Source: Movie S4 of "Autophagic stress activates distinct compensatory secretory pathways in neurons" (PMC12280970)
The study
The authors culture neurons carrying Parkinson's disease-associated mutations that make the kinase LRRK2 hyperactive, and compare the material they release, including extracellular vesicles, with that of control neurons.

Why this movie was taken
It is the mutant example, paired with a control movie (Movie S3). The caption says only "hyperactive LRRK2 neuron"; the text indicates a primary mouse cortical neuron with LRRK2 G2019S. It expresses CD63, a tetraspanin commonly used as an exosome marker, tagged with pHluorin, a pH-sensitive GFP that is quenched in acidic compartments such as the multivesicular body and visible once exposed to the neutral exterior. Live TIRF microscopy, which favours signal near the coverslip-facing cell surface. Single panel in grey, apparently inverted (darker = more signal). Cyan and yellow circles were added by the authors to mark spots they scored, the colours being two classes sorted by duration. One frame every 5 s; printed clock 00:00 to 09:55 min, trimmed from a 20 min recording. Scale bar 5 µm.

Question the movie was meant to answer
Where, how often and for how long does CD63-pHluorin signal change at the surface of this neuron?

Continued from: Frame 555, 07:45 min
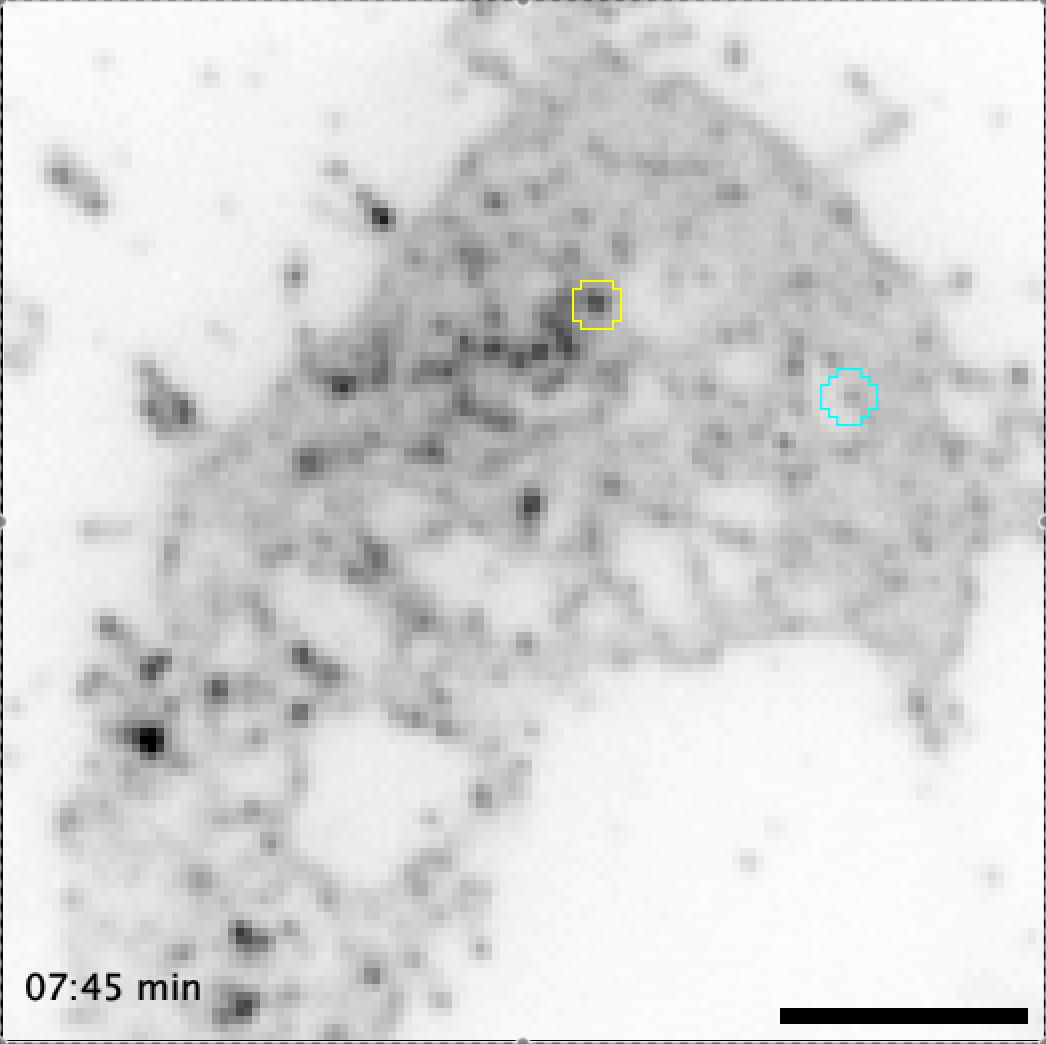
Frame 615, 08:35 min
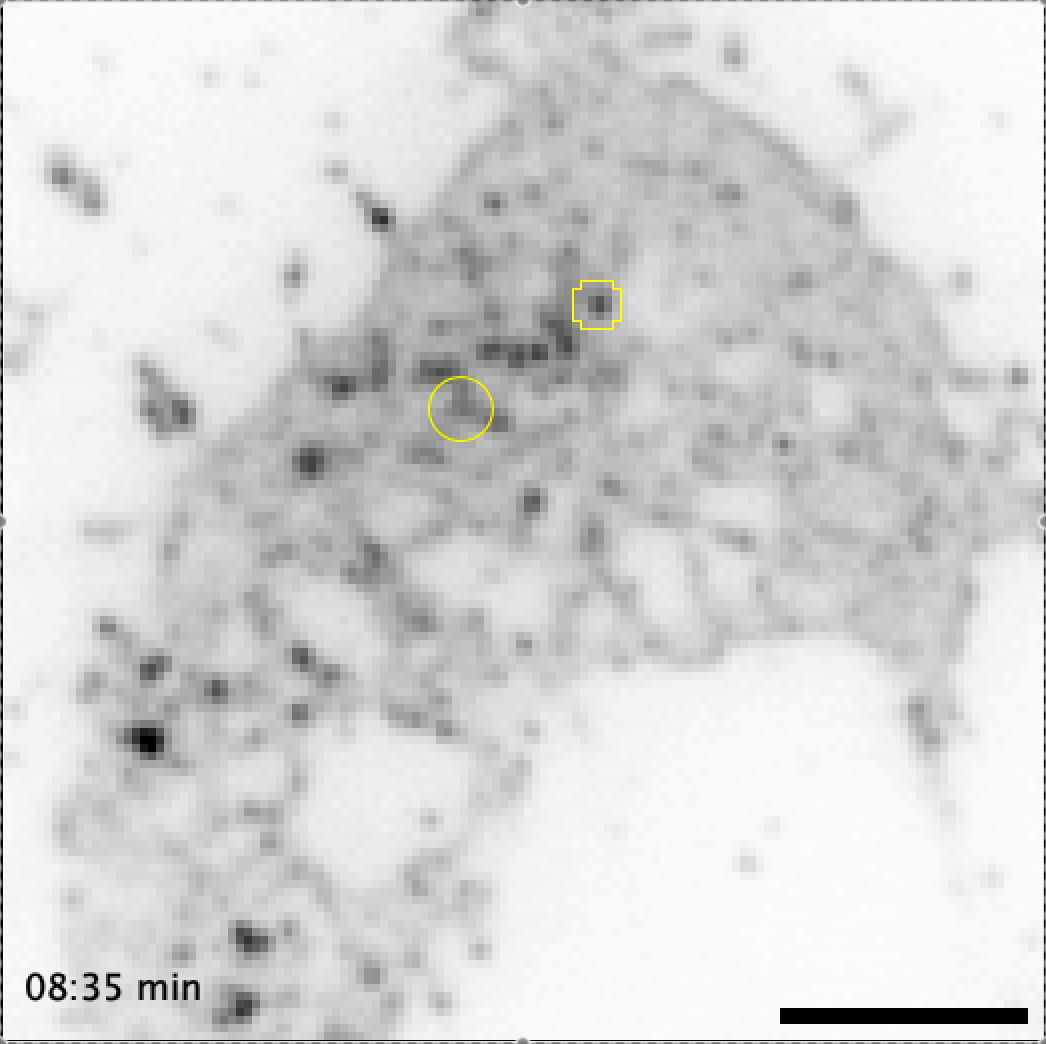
The authors score two new CD63 events. The shorter-class one, above the central gaps, is circled from 08:10: a pale spot of membrane gains CD63 over about 15 s, peaks at 08:20 and is back to its starting level by 08:35. So gradual and symmetrical a hump differs from the sharp onset expected of a pore opening; a compartment drifting toward and away from the membrane, or membrane touching down, fits better. The longer-class one, in the upper-left cluster, is first circled at 08:35 around weak, diffuse signal already there at 07:45; its duration cannot yet be judged.

The fourth shorter-class event ends abruptly at 08:10, after about 45 s at a steady level, and the pale gap is open again at its site by 08:15. This strengthens the reading that membrane settled onto the coverslip and lifted again.

The first scored site dims again by 07:55, after about 10 s. The first longer-class compartment keeps swinging, strong at 08:00, weaker at 08:15 and strong at 08:20, nearly 5 min after onset. An unmarked older punctum on the left also strengthens sharply by 08:25, while one on the right, dark at 08:15, weakens within 10 s. Fusion or movement in the TIRF field could explain either.

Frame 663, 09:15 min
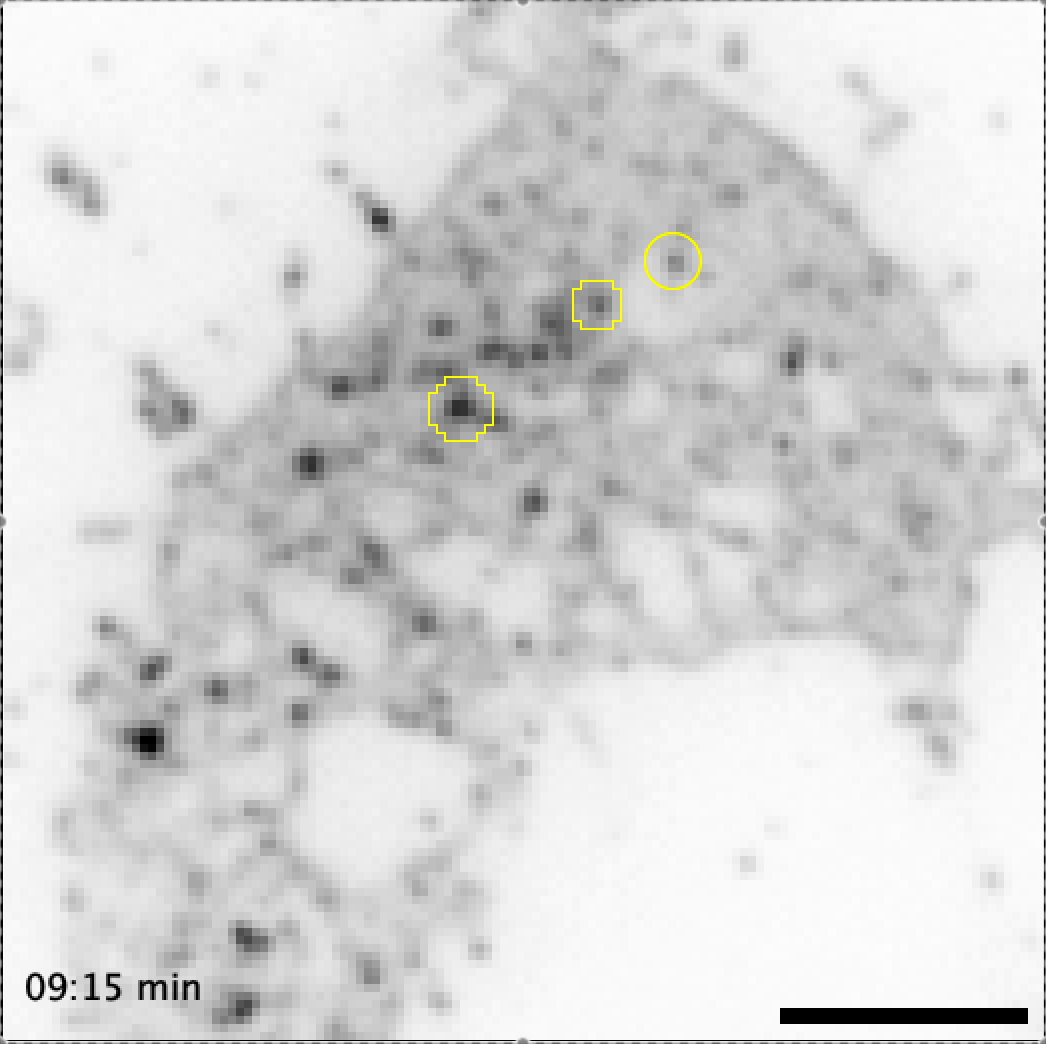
The second longer-class site, in the upper-left CD63 cluster, now gives one of the clearest rises on this neuron. Its diffuse signal stays weak through 08:45, becomes a compact dark punctum by 08:55 and is stronger still by 09:05 to 09:15. The doubtful onset at 08:35 therefore preceded a real gain. An MVB that first opened through a narrow pore and then neutralised more fully could produce this, but so could a neutral compartment moving in stages toward the membrane. Older puncta nearby do not rise with it, arguing against focus drift.

The first longer-class compartment falls almost to its pre-event level from 08:40 to 08:50, then partly recovers by 09:00. Its signal is thus not continuous, though it returns at the same place more than 5 min after onset.

A third longer-class event is circled at 09:15, at the edge of the round pale patch. CD63 there rises by about half in 5 s to a small, distinct punctum while the surrounding membrane stays pale, which fits a pore opening or the arrival of a neutral compartment. On the right, unmarked puncta brighten and fade along the rim of the pale gap at 08:40 to 08:50, and one is dark again at 09:15. The distal thread of the lower-right process fades from view intermittently, probably as it lifts.

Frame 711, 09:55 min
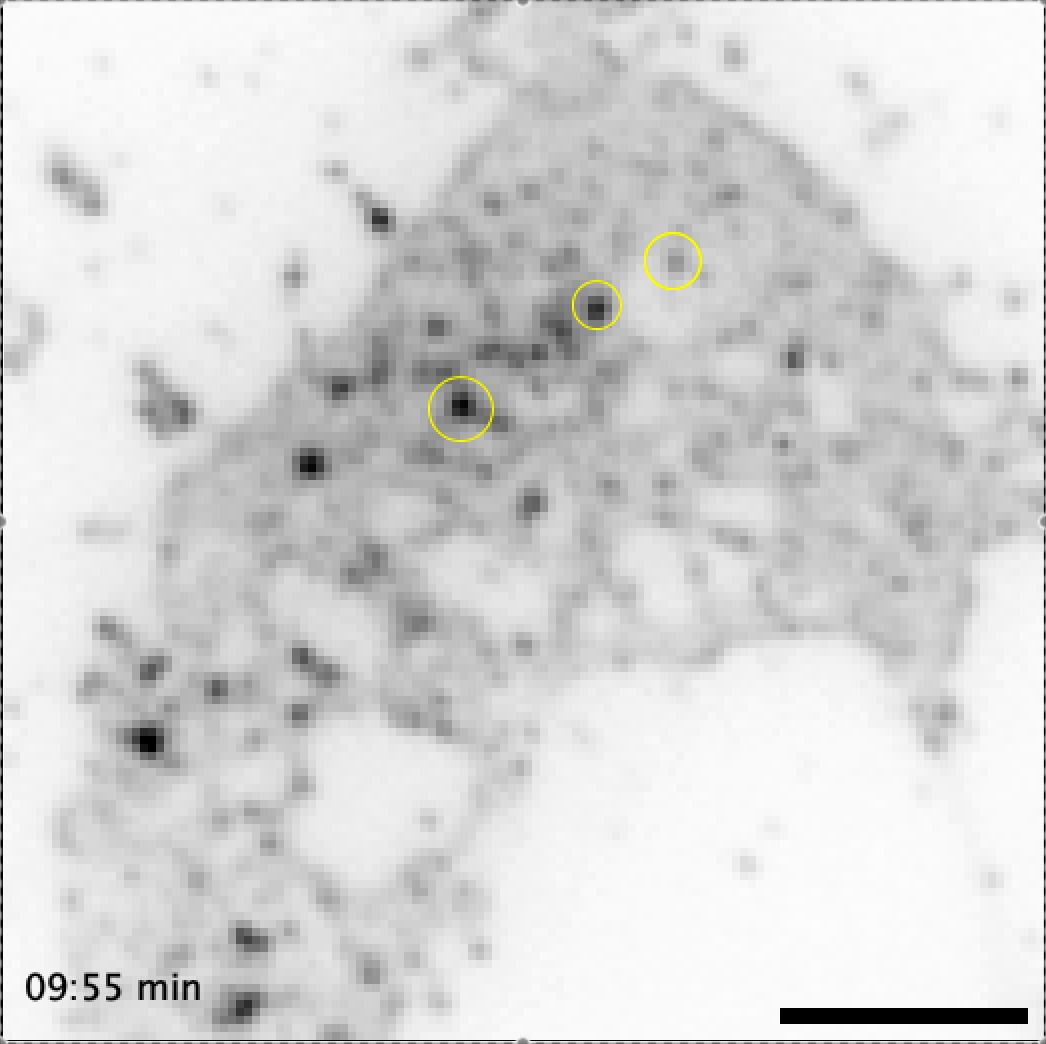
Three longer-class sites still carry CD63 signal on this neuron as the movie ends, so their durations are minimum values. The first, at the edge of the upper-left cluster, stays weak to 09:25, wavers, then rises from 09:45 to a strong compact punctum at 09:55, over 6 min after onset. Nearby cluster puncta do not rise with it, so a tethered compartment moving within the TIRF field or shifting its luminal pH still fits best; another fusion remains possible. The second strengthens further to 80 s after it was marked, consistent with an open MVB or retained vesicles. The third stays small but steady for 40 s.

Unmarked sites repeat earlier behaviour. At the lower-lobe gap, CD63 switches back on at 09:40 at the place and brightness of the event scored at 03:20, and persists. The first scored site lights for one frame at 09:35. The simplest reading is that the same compartments return to view, rather than fresh MVBs fusing each time. Close to the second longer-class site, another punctum is dark only at 09:40. On the right, the punctum that darkened at 09:15 holds steady to the end.

An older punctum on the left strengthens by 09:25 and weakens at 09:50, so unscored CD63 also fluctuates. Neither secretion of vesicles nor a LRRK2 effect is shown by this cell alone.

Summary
CD63-pHluorin is quenched inside acidic multivesicular bodies (MVBs), so an MVB opening at the plasma membrane should appear as a sudden spot. This neuron already carried surface CD63 at 00:00, including bright puncta, many of which lasted to 09:55. Over about 10 min the authors marked eight events. Five belong to the shorter class (from 01:25, 03:20, 04:55, 07:25 and 08:10) and lasted about 15, 105, 40, 45 and 25 s. They were small. The first three switched on and off sharply, within about 5 s; the fourth filled part of a pale gap, and the fifth rose and fell gradually. Three belong to the longer class. The first rose at 03:35 to 03:40 beside the upper-left cluster and was present at 09:55, but dipped almost to its starting level around 06:40 and 08:45. The second was marked at 08:35, became compact by 08:55 and strengthened. The third, from 09:15, stayed small and steady. No halo was seen, which tells little at one frame per 5 s. Throughout, pale gaps shifted, probably as membrane lifted and settled, and many unmarked puncta switched on and off. Fusion is plausible at some sites but unproven.

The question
The movie answers partly. Where: all three longer-class events lie in the upper part of the footprint, in or near the upper-left cluster (09:55). Shorter-class events are scattered across that cluster, the upper-left margin (05:05), the lower-lobe gap, the right side and the central gaps. How often: eight marked events in 9 min 55 s. The caption of the paired control movie calls its circles examples, of "exosome fusion events" and of "prolonged CD63 events". If the same key applies here, the authors count five as fusions, and eight is not a full census. How long: 15 to 105 s for the shorter class; in HeLa cells, CD63-pHluorin fusion signals averaged about 107 s (PMC5839777). Longer-class values are minima of over 6 min (with dips), 80 s and 40 s, because all three are present at 09:55; the last two were probably classed using the trimmed footage. The control movie carries three circles in the same time, two shorter and one prolonged, but one cell of each genotype cannot show a LRRK2 effect.

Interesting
1. Several sites switch on again at exactly the same place. The first scored site (01:25) returns at 07:25, 07:45 and 09:35, and the lower-lobe site (03:20 to 05:00) returns at 09:40 with the same brightness, each time in one frame. A compartment tethered under the membrane, opening and closing or moving in and out of the TIRF field, explains this more simply than separate fusions. If so, counting bursts would overcount MVBs. The recurrence is clear; the cause is uncertain. A pH-insensitive red tag on CD63, with brief acidification of the medium, would separate the two.

2. The first longer-class compartment swings repeatedly at a fixed site (strong at 05:05, faint at 06:40, strong at 07:15 and 09:55), and its swings do not follow other puncta, overall brightness or focus. A flickering pore, pH cycling or local changes in depth could cause them. Faster imaging with the same red tag would help.

3. Much of the unmarked activity on the right lies on the rim of one pale gap that wanders but persists. At 01:00 and 02:20, two puncta become one dark spot and then two again, with little change in total CD63 around the gap. This looks like fusion and loss but is more likely membrane contact moving, with moderate confidence; it could also explain the event scored at 07:25. In contrast, the lower-lobe event switched without any change in its gap. Interference reflection imaging alongside TIRF would test this.

